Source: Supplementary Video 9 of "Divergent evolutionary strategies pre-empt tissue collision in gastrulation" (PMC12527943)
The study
The authors compare gastrulation in several fly species, including Drosophila melanogaster and the midge Chironomus riparius, using live imaging and genetic and optogenetic perturbation, to ask how neighbouring tissues that change shape at the same time affect each other mechanically.

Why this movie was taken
It follows cell division in the head of a living C. riparius embryo with no gene perturbation. The embryo was injected with Gap43-eGFP mRNA, which labels cell outlines (grey). Single panel, lateral view of the head. The authors overlaid colours on cells that divide, from 5 timepoints before division to 3 after: magenta to cyan for cells scored as dividing out of the plane of the epithelium, red to yellow for cells scored as dividing in the plane. Confocal imaging, one frame every 90 s, at 25 °C; the printed clock runs from 00:00 to 37:30 min:sec. What clock zero corresponds to, and whether frames are slices or projections, is not stated. Scale bar 10 µm.

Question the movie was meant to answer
When and where do head cells divide, and how are divisions of each orientation distributed in space and time?

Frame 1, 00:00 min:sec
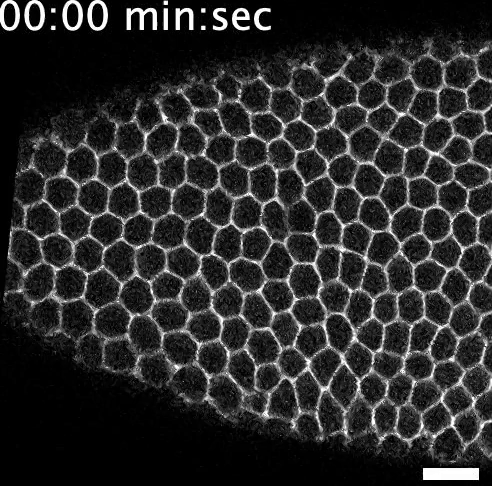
The head of this midge embryo is a single-layered epithelium that wraps the yolk and tapers toward what is probably the anterior pole, with the trunk beyond the wide end. Gap43-eGFP, anchored to the plasma membrane, marks each cell's outline but not its nucleus or spindle, so division has to be read from shape: mitotic cells usually round up, then pinch in two. Spindle orientation decides the mechanical outcome. A spindle lying in the sheet leaves both daughters at the surface, where they take up area and push on neighbours; an upright spindle sends one daughter basally, which can lower the surface area the pair needs. In *Drosophila*, head cells divide in patterned groups called mitotic domains, one of which, domain 9, divides out of plane. The movie asks when and where each orientation occurs here, while neighbouring tissues are also changing shape.

At clock zero the sheet appears to be in interphase. Its cells form a closed mosaic of mostly five- to seven-sided outlines about 5–6 µm across, with none visibly pinching. No cell carries a division overlay, so none was scored as dividing within the next five timepoints, about 7.5 min. Packing is most regular anteriorly; cells toward the trunk and one lateral margin are more uneven and sometimes elongated, perhaps from early tissue strain or surface curvature.

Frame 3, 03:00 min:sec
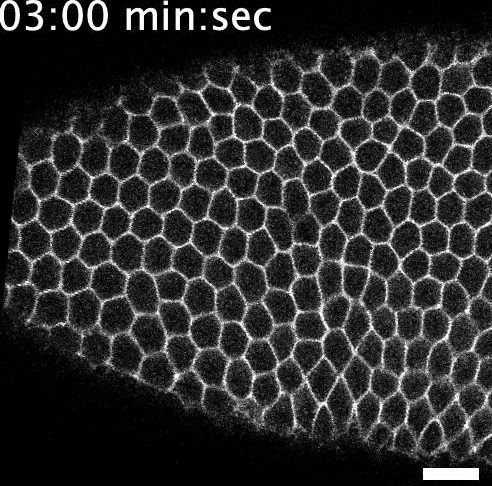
The head epithelium is moving before it divides. On the trunk side, cells and junctions travel together toward the lateral margin where cells were already stretched, covering about 2–3 µm in 3 min at a fairly steady pace. The cells largely keep their neighbours, so the sheet seems to be carried rather than rearranged. Close to that margin, cells become taller and more diamond- or wedge-shaped, with long axes pointing along the movement.

Pull from tissue changing shape beyond the margin, possibly ventral mesoderm internalising, could both draw the sheet and stretch its nearest cells. A slight roll of the embryo would also shift everything together, and an optical section cutting curved tissue obliquely could lengthen cells near the edge, so tension is not established.

No cell clearly rounds up or pinches, and there is still no overlay. By the authors' scoring, this extends the division-free period to about 10:30.

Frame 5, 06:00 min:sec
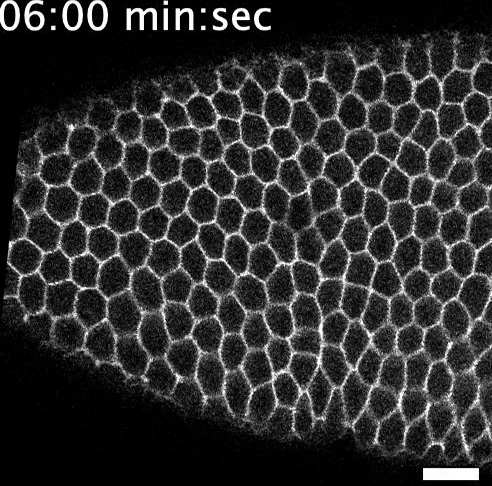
The head epithelium is still flowing, and the flow differs by region. Near the trunk, cells have moved another 2.5–3.5 µm toward the stretched lateral margin, about 1 µm/min. Cells nearer the anterior end shift 1–2 µm trunkward with little movement toward that margin. A roll would also displace the narrow tip less, but should not by itself carry cells trunkward, so roll alone is now a weaker explanation. Tissue drawn past the margin, with the head following, fits better, although the source of the pull is out of view.

Cells along the margin stay elongated and some become narrower, while more cells on its anterior side now look tall. Most neighbours still stay together: even a nearly four-way junction in the trunk-side sheet persists without an obvious exchange, so the sheet accommodates movement mainly by displacement and shape change.

No cell visibly divides, and the missing overlay means no scored division before about 13:30.

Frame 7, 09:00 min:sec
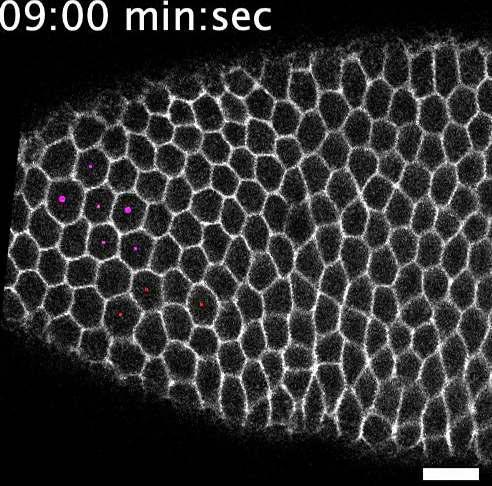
The head is entering its first division wave, by the authors' retrospective scoring. Two cells near the anterior end were tagged at 07:30; by 09:00 there are six future out-of-plane divisions and three in-plane. Given the tagging rule, these predict divisions near 15:00 for the first pair and 16:30 for the rest. None pinches yet. The leading pair have broad, rounded outlines, possibly early mitotic rounding, but other tagged cells look like their untagged neighbours.

The out-of-plane cells form one contiguous cluster, with the in-plane cells just beside it toward the stretched margin. Such clustering suggests locally patterned mitotic entry, as in *Drosophila* domains, although local mechanics could also influence spindle orientation.

The untagged trunk-side sheet still flows at roughly 1 µm/min, while the tagged anterior patch barely moves. Trunk-side cells are lengthening along the flow and their junctions increasingly align with it, which supports stretching but does not measure tension.

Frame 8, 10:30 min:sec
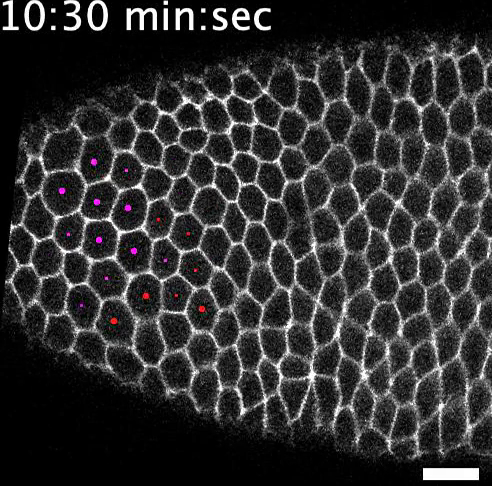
The mitotic wave is widening, and its leading cells now look like they are rounding up. Tagged cells have gone from nine to 18: 11 scored out of plane and seven in plane, with the newcomers due to divide near 18:00. Most early-tagged cells are broader and rounder, some by about 0.5–1 µm, as expected from cortical stiffening and swelling at mitotic entry. The patch spreads outward slightly, while a few untagged neighbours look narrower, so rounding cells probably claim surface from interphase ones. None pinches yet.

The out-of-plane group grows around its first cells. The new in-plane cells line its trunkward side, so the in-plane group flanks the cluster there as well as toward the stretched margin. That supports regional control of spindle orientation, whether by patterning or local mechanics.

The trunk-side sheet quickens to roughly 1.5–2 µm/min. One untagged "long cell" there is probably two neighbours sharing a faint border, not a division.

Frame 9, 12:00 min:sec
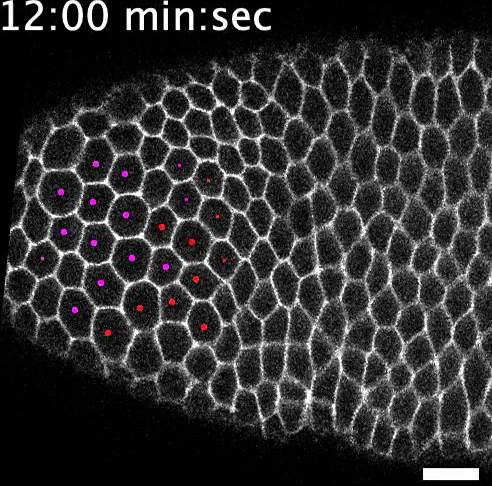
The head is being pulled harder just as the mitotic wave spreads. Trunk-side cells nearest the stretched margin now move at about 3 µm/min, those nearer the head's middle at about 2, while the leading rounded anterior cell hardly shifts. This gradient implies the sheet is being extended, and side walls line up along the flow, placing cells in grid-like rows. Some vertices are nearly four-way, but no clear neighbour exchange follows. The flow also carries tagged in-plane cells on the trunkward flank up to 3 µm.

Tagged cells rise from 18 to 24: three more of each orientation, due near 19:30. In-plane newcomers again line the trunkward front, but two out-of-plane newcomers sit beyond an untagged cell and an in-plane one, so that group is no longer strictly contiguous. Several tagged cells keep rounding, one widening by about 1–1.5 µm; none pinches. Some untagged neighbours are equally large, so size alone does not identify mitosis.

The earlier "long cell" now shows a clearer dividing border, supporting two neighbours.

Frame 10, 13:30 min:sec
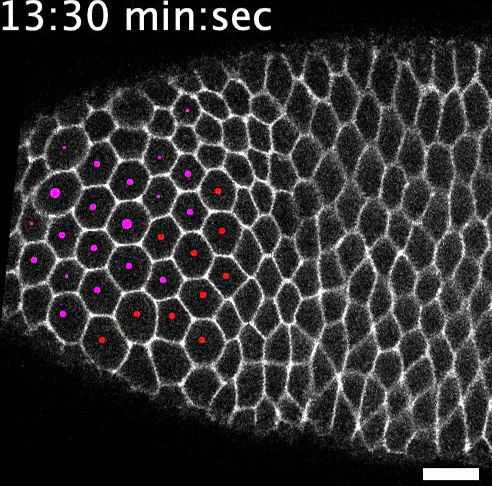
The mitotic wave now recruits only future out-of-plane dividers, while committed cells keep rounding. Six cells join, bringing the tags to 20 out of plane and 10 in plane; the newcomers are due near 21:00. Two fill gaps in the out-of-plane group, including the cell that had isolated two members, so that break reflected timing rather than a separate region. Others extend the group anteriorly and away from the stretched margin, one still standing apart. One newcomer was already among the large, round untagged cells, so swelling there may begin over 7.5 min before division.

The anterior leader widens by about 1 µm and several in-plane cells by 1–1.5 µm. The patch lengthens about 2 µm along the head, pinching an untagged cell beside two in-plane cells into a wedge. Rounding cells are therefore probably pushing on neighbours.

Trunk-side flow is still strong, at roughly 2–3 µm/min and fastest toward the stretched margin, without clear neighbour exchange, and it carries the trunkward in-plane cells along. No cell pinches yet; the first pair is due next frame.

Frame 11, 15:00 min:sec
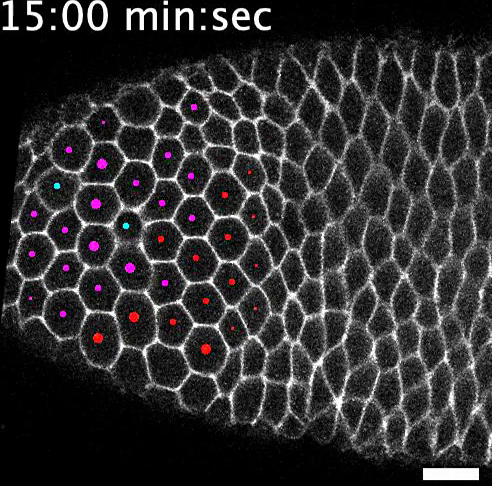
The first out-of-plane divisions arrive on schedule in the two leading anterior cells. The inner cell contracts from about 8 to 6 µm across within 90 s, and its border becomes hazy. The other also narrows slightly and its outline dims. No second daughter appears beside either cell, as expected if each upright spindle sends one daughter basally, although that daughter is not visible here. Rounding cells had taken up surface, and these divisions now give some back. Neighbours close in around the inner cell without leaving a gap.

Seven cells are due next frame, four out of plane and three in plane. Two of the in-plane ones are longer along the flow, which could be early anaphase or stretching.

Tags reach 22 out of plane and 15 in plane. Five in-plane recruits line the trunkward front, so the out-of-plane-only recruitment at 13:30 was a brief pause. Trunk-side flow runs at about 2–3 µm/min, with no clear neighbour exchange.

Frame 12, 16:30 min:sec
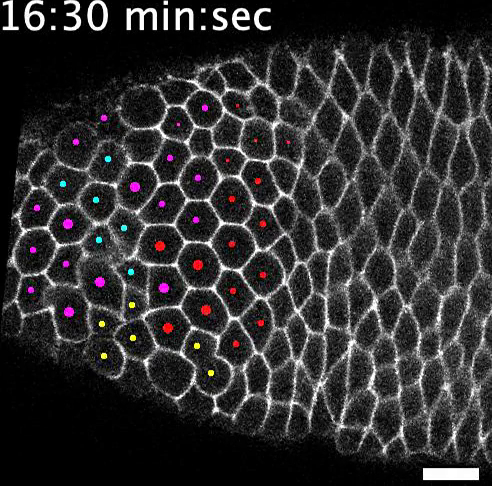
The two division orientations now have opposite effects on the head surface. The three in-plane cells due this frame have each become two surface daughters, about 6 µm apart. All three pairs separate roughly along the flow, one tilted by about 25–30°. Two had lengthened on this axis at 15:00, so that was probably early anaphase, and stretch may help set the axis, although three divisions cannot establish this. The trunkward pair has a pinched waist with no clear complete border, suggesting ongoing cytokinesis.

The four out-of-plane cells due instead shrink without a visible sister. Two shrink only slightly, but the one nearest the in-plane divisions narrows from about 8 to 4.5–5 µm. A rounding neighbour widens by about 1 µm, apparently taking up vacated surface.

Scored cells reach 23 out of plane and 19 in plane. The four in-plane recruits sit trunkward, away from the stretched margin, so that flank now extends across more of the head. Nine divisions are due next frame. Trunk-side flow is the fastest so far, about 2.5 µm/min away from the stretched margin and up to 3.5 nearer it.

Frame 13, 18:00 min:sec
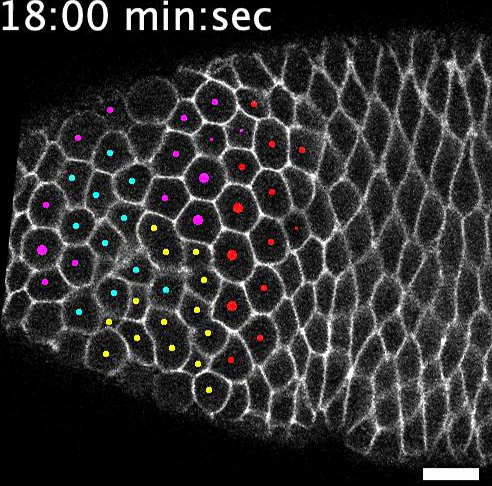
The head now divides in both orientations at once, on opposite sides of the same boundary. All nine cells due this frame respond. The five out-of-plane cells shrink without a visible surface sister, several from about 8 to 6.5 µm across. Cells nearest the tip move 1.5–2.5 µm trunkward while those deeper in the cluster move less, as if the tip were drawn into the vacated surface, though a small embryo shift could contribute.

The four in-plane cells lengthen into daughter pairs about 5 µm apart. With the first three, all seven axes lie within roughly 30° of the flow, strengthening the link to stretch without separating it from patterning. Two new pairs still share one elongated outline; the other two are already pinched. The earlier waisted pair now has a clear border, with unequal surface areas.

Recruitment is waning: two out-of-plane cells join away from the stretched margin and one in-plane cell joins the trunkward front, making 25 and 20. Six divisions are due next frame. Trunk-side flow stays fast, at about 2–3.5 µm/min.

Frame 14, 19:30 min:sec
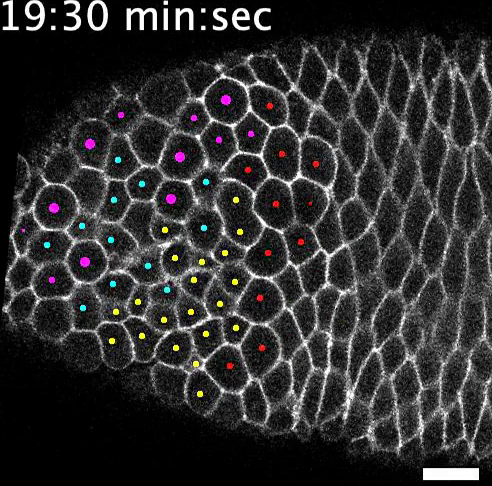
The head's mitotic wave is passing from rounding into cytokinesis, and its two orientations still alter the surface in opposite ways. All six divisions due now occur. The three in-plane cells become surface pairs about 5–6 µm apart, one still inside a single faintly waisted outline. Their axes lie within about 35° of the flow, as for the first seven. The two pairs that shared outlines at 18:00 now have borders, so new membrane probably separates sisters within about 90 s.

The three out-of-plane cells show no surface sister. One shrinks from about 8 to 5 µm; the others shrink less. The first two lose their tags by rule; one looks broader again, so lost surface may be partly regained.

Each orientation gains one cell (26 and 21). The in-plane recruit, at the trunkward front, is already widening. Six out-of-plane cells are due next frame and no in-plane cells, reflecting the 13:30 pause. Trunk-side flow continues at about 2–3 µm/min, with some trunkward drift.

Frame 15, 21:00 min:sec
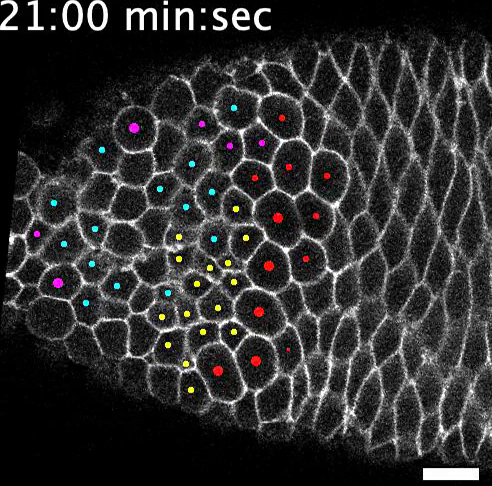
The head's surface is now shrinking only on the out-of-plane side. All six out-of-plane divisions due now occur without a visible surface sister. One cell near the anterior tip contracts from about 7.5 to 5 µm across; another narrows from about 8 to 6.5 µm, and others shrink less. Cells now losing their tags have crisp polygonal outlines, but most hold at roughly 35–38 µm², near their size before rounding and well below the 45–55 µm² they covered just before division. Out-of-plane division therefore mainly gives back the surface that rounding had borrowed; only the most contracted cells have widened again.

No in-plane division was due. The pair sharing a waisted outline at 19:30 now has a clear border between sisters, again within 90 s. Five in-plane cells due next frame remain large; one lengthens about 2 µm along the flow, but another elongates obliquely, a test of the axis trend.

Recruitment is nearly exhausted: one in-plane cell joins trunkward, making 26 and 22. The sheet also shears: anterior cells away from the stretched margin move trunkward by up to 3 µm, while dividing cells near it move anteriorly by 1–2 µm. Uneven tissue forces, or embryo rotation, could produce this.

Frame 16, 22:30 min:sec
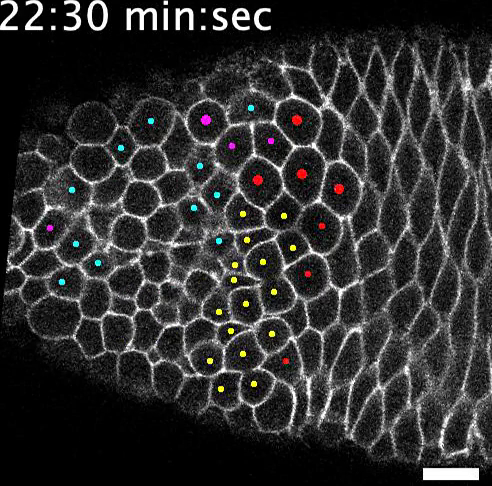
The head's trunkward front now adds surface cells in a burst. All five in-plane cells due now split into visible sisters about 5.5–7 µm apart, and the new daughters crowd their anterior neighbours: at least two daughters from the 19:30 divisions flatten into thin wedges. Four axes lie within about 20° of the flow. The obliquely stretched cell divides about 40° off it, along its own long axis, so local cell shape may predict orientation better than flow direction alone.

The two out-of-plane cells show no surface sister, but they differ. The one near the tip shrinks from about 7.5 to 6.5 µm, whereas the other stays broad, so surface loss does not always appear within this frame.

No cell is newly tagged, leaving totals of 26 and 22; the divisions tagged so far are due by 28:30. Of the four in-plane cells due next, one lengthens from about 7 to 9.5 µm along the flow. Cells at the trunkward front still drift 2–3 µm.

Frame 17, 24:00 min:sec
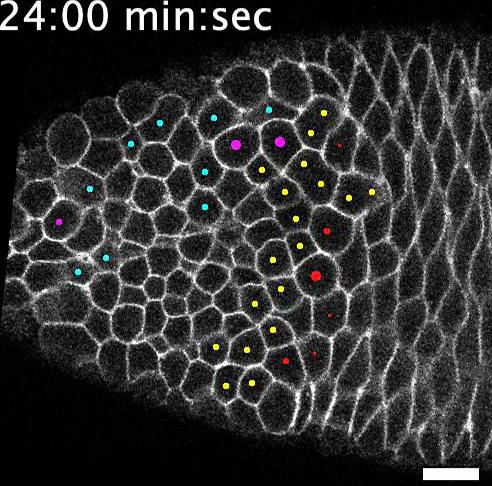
The head's mitotic wave keeps advancing trunkward, but its in-plane divisions no longer follow the flow. All four cells due now divide at the surface, with axes about 30–75° off the flow. The most trunkward mother was longer along the flow at 22:30 (about 10 by 7 µm), yet elongates nearly across it, so neither flow nor earlier cell shape fully predicts orientation. Three pairs still share undivided outlines; the fourth has already pinched into two small cells.

The out-of-plane cell due now narrows by just under 1 µm, and no surface sister appears. Two neighbours, due next frame, widen by about 1 µm, consistent with rounding.

Three in-plane recruits join at the trunkward front, making 26 and 25, so scored divisions now extend to about 31:30. The flow is slackening: the trunk-side sheet nearest the stretched margin slows from about 2.5 to 1.7 µm/min, and tagged front cells move under 1 µm toward that margin, while anterior cells shift up to 3 µm trunkward. Weaker pull could loosen axis alignment, though a small embryo shift may contribute to the motion.

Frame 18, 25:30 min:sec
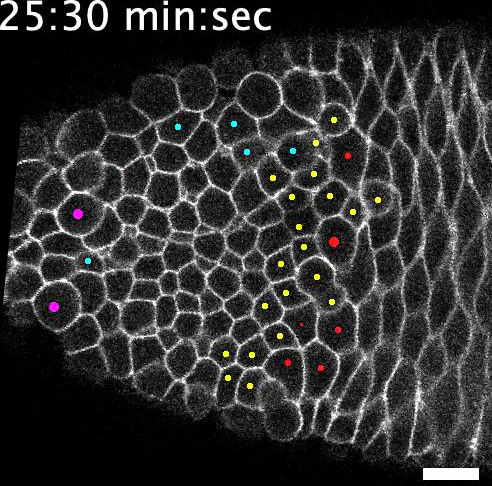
The head is still dividing in both orientations, but at a slower rate. The two out-of-plane cells due now shrink from about 8 to 6–7 µm across and turn hazy, with no visible surface sister. The one in-plane mother due splits into unequal daughters about 5 µm apart, roughly 30° off the flow, so the poor alignment at 24:00 was not a complete loss. The three pairs then sharing outlines now look separated, again suggesting cytokinesis within about 90 s.

One in-plane recruit fills a gap behind the trunkward front. One out-of-plane cell at the anterior edge is newly tagged but already marked as imminent, probably because it was hard to follow earlier; late tagging means the five-timepoint forecast can miss cells. Totals reach 27 and 26.

Front cells again move 2–2.5 µm toward the stretched margin, but the trunk-side sheet does not recover its earlier speed, moving at about 1–2 µm/min, so the weaker flow persists there. Cells far from the margin move about 3 µm trunkward while tip cells drift away from it: together a turning motion, either tissue circulation or embryo rotation.

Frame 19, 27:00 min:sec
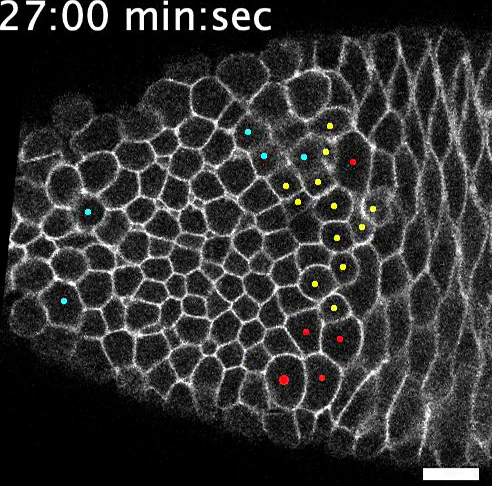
The head finishes its scored out-of-plane divisions while in-plane ones continue. The last two out-of-plane mothers, near the tip, release surface without a visible sister: one goes from about 8.5 µm across and round to a hazy patch near 6 µm, the other becomes angular and narrows to about 7.5 µm. A crescent-shaped neighbour wrapped around the first fills out, as expected when mitotic rounding pressure is lost and surface freed.

The one in-plane cell due makes two bordered daughters about 5 µm apart, 10–15° off the flow. Among earlier pairs with oblique sisters, two near the trunkward front swing roughly 30° toward the flow; others turn less, and one slightly away. Anterior cells press 2–3 µm trunkward while front cells flow about 1.5–2 µm, so squeezing and stretching may reorient sisters after division. Rigid embryo rotation cannot explain pairs turning in opposite senses.

No cell joins: totals stay 27 and 26, with five in-plane divisions left, one due next.

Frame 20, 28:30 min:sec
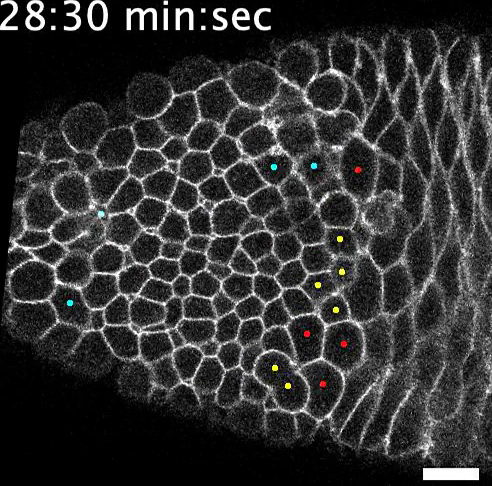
The head is now in a tail of in-plane division, while its last out-of-plane cells keep surrendering surface. The one in-plane mother due forms a waisted surface pair with no clear border between sisters, so cytokinesis is ongoing. She was longer along the flow (about 9.5 by 7 µm) but divides about 35° off it, again showing that earlier shape does not fix orientation.

Of the two out-of-plane cells near the tip, one narrows from about 7.5 to 6 µm; the other nearly vanishes where its neighbours meet, probably having sunk below the imaged level. An earlier out-of-plane divider away from the stretched margin regains a crisp outline.

The newest bordered pair turns less than 10° toward the flow and the 25:30 pair hardly turns, weakening sister reorientation as a general effect. Large, round, untagged cells come into clearer view along the far margin, moving about 2 µm; they may include unscored mitoses.

No cell joins. Four in-plane divisions remain, none due next frame.

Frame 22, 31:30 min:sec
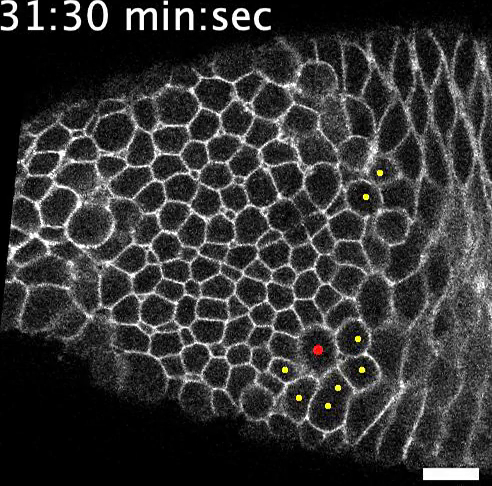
The head's scored division wave is nearly over, and its remaining surface growth is confined to the trunkward in-plane front. No division was due at 30:00. At 31:30 three mothers split into surface daughters, with axes roughly 5–30° off the earlier flow. Two pairs already have borders, one with unequal sisters; the third still shares one outline, so its cytokinesis is unfinished. The 28:30 pair is now fully bordered and has turned about 10° toward the flow.

One in-plane mother remains, broad, hazy and due at 33:00. Two of the new pairs' mothers were also hazy just before splitting, so a hazy border is not specific to out-of-plane division.

Near the tip, an untagged cell goes from crescent to oval to a circle about 8 µm across, probably an unscored mitotic rounding.

Front cells move 1–2.5 µm toward the stretched margin by 30:00, then mainly trunkward. Anterior cells share that 2–3 µm trunkward shift, so embryo movement may contribute.

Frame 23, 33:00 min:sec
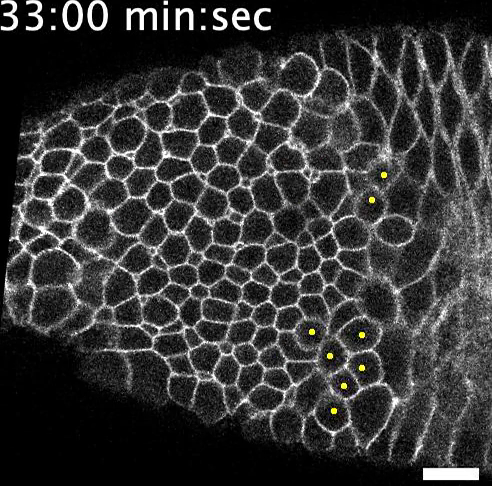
The head completes its scored division wave: the last in-plane mother forms two surface sisters about 5.5 µm apart, 35–40° off the earlier flow and tilted opposite to most neighbouring pairs. No tagged mother remains, so all 27 out-of-plane and 26 in-plane cells have divided. The pair sharing an outline at 31:30 now has a border and unequal sisters, again within 90 s.

Mitosis itself probably continues. The untagged round cell near the tip shrinks from about 8 to 6.5–7 µm and turns hazy, with no clear sister, consistent with unscored out-of-plane division. Just trunkward of it, two hazy, squeezed cells become broad, crisp polygons, probably reclaiming freed surface, although a focal shift could contribute. On its other side, a flattened untagged cell domes up, perhaps rounding for mitosis.

Front cells move only about 1 µm, mostly trunkward, while anterior cells shift 2–2.5 µm trunkward: either the head shortens or the embryo turns.

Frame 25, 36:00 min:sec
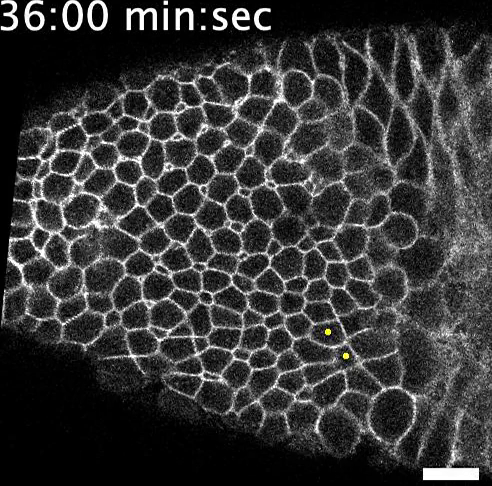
The head's newest in-plane daughters are settling back into the epithelium. Round at 33:00, several front daughters are now angular and share straight walls, as expected when mitotic cortical tension falls and adhesion pulls cells flat. Their sister axes follow no common rule: one 31:30 pair swung roughly 35° away from the earlier flow by 34:30, another about 20° toward it, and the final pair stays near 37°. Only that pair remains tagged, having moved about 3 µm trunkward.

Unscored mitoses probably continue. Just trunkward, a large untagged teardrop cell becomes a smooth, bright oval about 8 by 10 µm, suggesting mitotic rounding. At the tip, the domed cell narrows from about 8.5 to 6 µm, but the hazy cell beside it now lies next to another faint outline, leaving my out-of-plane reading at 33:00 uncertain.

Cells sharpening along the far margin, with sheet drift away from it, favour some embryo roll.

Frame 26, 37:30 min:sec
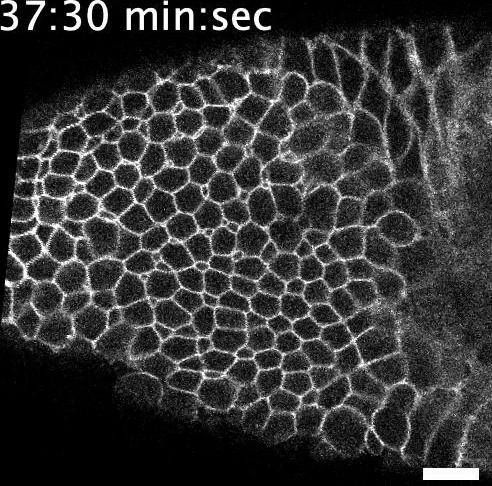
The head is still dividing beyond the scored wave. The large untagged cell at the far trunkward edge, a smooth oval at 36:00, now lengthens to about 12 µm and pinches into a waisted outline with one small and one large lobe and no border between them. That confirms it was rounding for mitosis and is now in in-plane cytokinesis, roughly 20–25° off the earlier flow. The totals of 27 and 26 therefore undercount divisions in view; cells near the edge or the end of the movie were probably not scored.

The final scored pair has lost its tags. Its hazy, smaller daughter expands into a crisp polygon, so sister inequality soon after division is partly temporary, or partly reflects the depth imaged. The pair turns about 10° toward the flow. Two round cells at the trunkward edge also become more angular as neighbours reseal against them.

Overall, out-of-plane divisions began and finished anteriorly, while in-plane divisions flanked them and spread trunkward for longer.

